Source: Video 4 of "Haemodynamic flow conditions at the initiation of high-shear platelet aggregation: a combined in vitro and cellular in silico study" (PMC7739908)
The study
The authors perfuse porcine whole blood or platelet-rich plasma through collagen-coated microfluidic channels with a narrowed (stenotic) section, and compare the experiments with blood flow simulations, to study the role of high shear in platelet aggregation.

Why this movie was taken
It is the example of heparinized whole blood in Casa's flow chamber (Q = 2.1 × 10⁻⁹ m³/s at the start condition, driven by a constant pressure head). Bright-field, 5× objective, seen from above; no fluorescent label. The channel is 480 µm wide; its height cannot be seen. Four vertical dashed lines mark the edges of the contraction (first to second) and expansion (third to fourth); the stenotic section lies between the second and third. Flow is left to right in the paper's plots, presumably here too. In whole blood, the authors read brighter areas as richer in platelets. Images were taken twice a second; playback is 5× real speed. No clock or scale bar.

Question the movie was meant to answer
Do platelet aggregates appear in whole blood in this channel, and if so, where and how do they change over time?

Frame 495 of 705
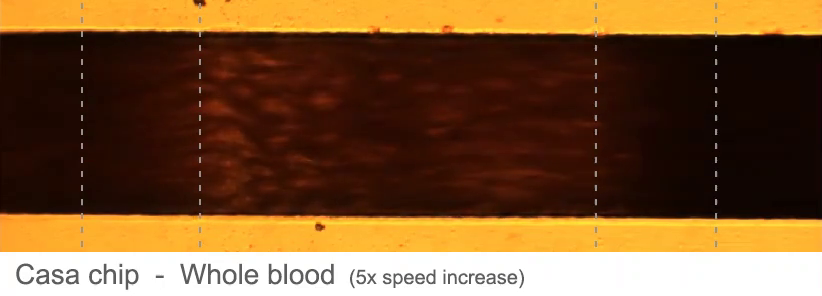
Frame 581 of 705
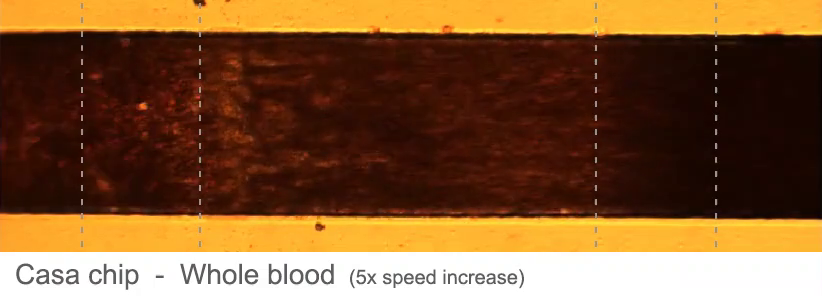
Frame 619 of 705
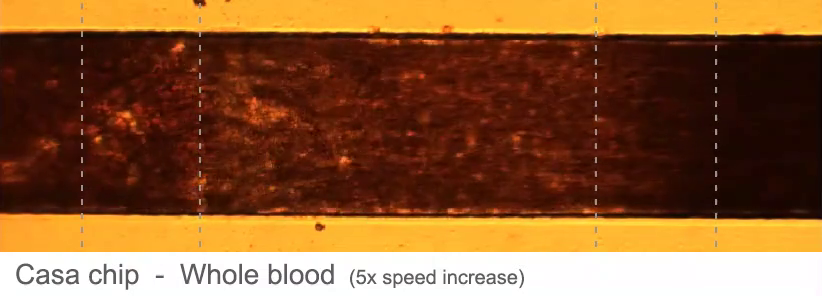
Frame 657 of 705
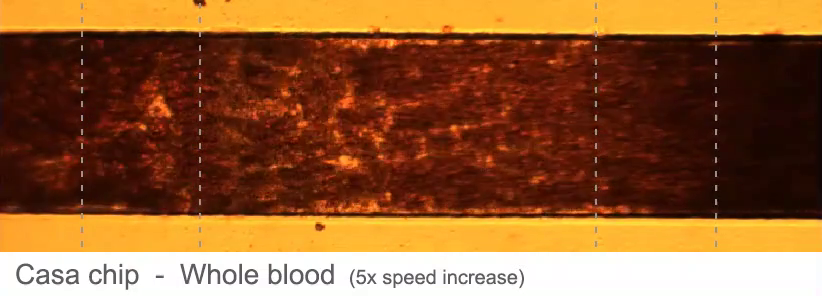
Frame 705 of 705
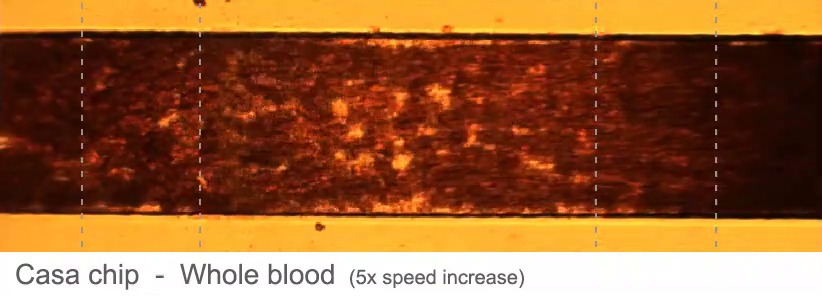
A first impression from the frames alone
Blood becomes coarsely speckled upstream of the barrier but hardly at all at matching depth downstream. Seen: pale speckles appear in the contraction by frames 529-548, pass the first line by 568-581 and coarsen into clumps. The expansion stays almost uniformly dark until about 619. At 705 it shows only fine streaks near the fourth line, and the outlet beyond stays nearly featureless. Established: red cells clump when shear falls, and clumping opens plasma gaps. Inference: if local shear alone set clumping, sections of equal depth carrying the same flow should speckle at about the same time. The barrier may therefore change the blood: it may hold pale material (plasma or platelet clumps) upstream, break up red-cell clumps passing through, or leave too little time for them to re-form. Unequal light path or illumination is the main dull alternative.

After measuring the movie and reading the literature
Blood turns grainy before a clot, later behind
In two movies of a platelet clot choking a narrowed channel, the slowing blood turned grainy before the clot and only tens of frames later after it, probably because passing through the clot region temporarily smooths the blood.

Two things come first. No movie labels red cells or platelets, or slows the flow without a clot, so the cause is untested. And blood speed could not be measured when the grain first appeared; equal mean speed then is inferred from equal flow and depth.

What is seen: as a platelet clot chokes the narrowing and flow falls, blood turns grainy upstream first. In the main movie the mid and deep contraction and inlet become grainy at frames 523-545, their mirror regions at 605-627, and contrast at frame 601 differs two- to fivefold [6]. By the end the difference is about twofold, so 'hardly at all' is too strong for the last frames. Video 2, whole blood in another chamber with a very short throat, repeats the delay: 447-459 upstream, 491-495 downstream [11]. That makes 2 of 2 whole-blood movies.

Is it only speed or light? Partly. Matching both, 13 of 13 downstream samples in the main movie are still smoother than upstream, but the median ratio falls to 1.5. In Video 2 it nearly vanishes across the full width (29 of 42, median 1.14; early 8 of 12, 1.06) and persists mainly in the early centre lane (14 of 14, 1.29) [41]. The samples overlap, so these counts describe movies, not independent trials. Focus and illumination drift do not explain it [10, 26].

The delay is the sturdier part. In Video 2 the late zone is a dark central core, and slower side margins turn grainy sooner [12, 26]. Downstream contrast is organised by when fluid left the barrier (R2 0.60, against 0.24 for time); the same analysis upstream gives 0.22 [41].

Interpretation: passage through the narrowing probably changes the blood. Established: red cells clump at low shear and separate at high shear; the paper's simulations put the highest stress in the throat [43]. Inference: clumps are torn apart there and re-form with time. Against this, parcels change little after about 40 frames [26]. A downstream darkening before the grain fits separated cells without proving them [6, 11].

Filtering is a serious rival. In plasma (Video 3), at equal speed, about 156 moving particles per frame lie upstream and 22-49 downstream [39], so retention or break-up of other clumps can occur with few red cells. The contrast is much weaker than in whole blood, and Casa plasma lacks a clear excess [31].

The paper does not describe the effect; its start and occlusion images precede it [19, 20, 40] and its plot shows only mean brightness [18]. The nearest paper opened shows cells leaving a narrow channel separated and clumping with residence time, without a clot [35]. What is left as new is the setting: a delay across a growing thrombus, in two movies.

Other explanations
1. Filtering: the clot holds back platelet clumps or other particles. For: in plasma (Video 3, one movie) at equal speed, 156 moving particles per frame upstream against 22-49 downstream at frames 741-780 [39]. Against as sole cause: plasma moving contrast is weak (0.026-0.036) beside 0.2 in whole blood; Casa plasma has no clear excess (inlet 0.0177, outlet 0.0195) [31]. 0.25 as main cause, about 0.5 as contributor.
2. Transport delay or small speed differences alone. For: Casa expansion flows 1.2-1.8x faster in view [17]; Video 2 full-width difference almost vanishes on matching [41]; grainy blood must cross a long throat in Casa. Against: blood already downstream should clump in place unless its history differs; Casa keeps 1.5x after matching. 0.12.
3. Unequal light, depth or focus. Baseline outlet is about 20% darker than inlet in Casa, 10% in Video 2 [6, 11]. Against: brightness-matched pairs, wall sharpness. 0.07.
4. Aggregates stuck to upstream walls. Against: contraction speckle moves 1-3 px per 2 frames, correlation 0.7-0.8 [17]. 0.04.
5. Motion blur from fast downstream jets. Elongation is modest (6.2 against 4.4 px) [10]. 0.02.

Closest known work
Nearest opened: PMC13604559 (passages [35]). Red cells enter a low-shear chamber 'in a relatively disaggregated state' after a narrow channel, and aggregation rises downstream with residence time. Same: shear history and time since a narrow passage set clumping. Differs: dextran-suspended cells, constant pumped flow, no clot. Left as new: only the observation of an upstream-first grain across a growing thrombus, in 2 whole-blood movies.
PMC6082273 (opened, passages [27]): aggregation from image intensity after stopping flow; no barrier.
PMC5355999 (opened, passages [34]): aggregates before and after a T-junction; no stenosis or thrombus.
PMC2740820 (opened, passages [36]): red-cell aggregation and expansions, with white-cell margination as outcome.
PMC7596481 (opened, passages [33]): same group and chambers, clot growth and shrinkage; fewer red cells let more light through. The passages returned report no speckle asymmetry; the paper was not read in full.
Abstract only: PMC5221363 (simulated aggregates through a stenosis [23]), PMC7828603 and PMC7560465 (thixotropic blood models [38, 30]).

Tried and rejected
An earlier reading, that a twofold difference survives speed matching, was replaced: matching speed and brightness together gives 1.5x in Casa and 1.06-1.29x in early Video 2 [41]. Lag correlation before frame 581 (Casa) peaks at zero shift from static pattern or compression; no speeds are claimed there. Outlet speeds near 0 reflect static pattern in a very dark region and were not used. Video 2 centre-lane speed before about 531 was unreliable, so the first parcel analysis [26] was repeated from 531 with an upstream control [41]. Two bottom wall strips overlap the channel and were discounted [10]. Isolated duplicate frames (8 of 352 pairs) do not affect averages.

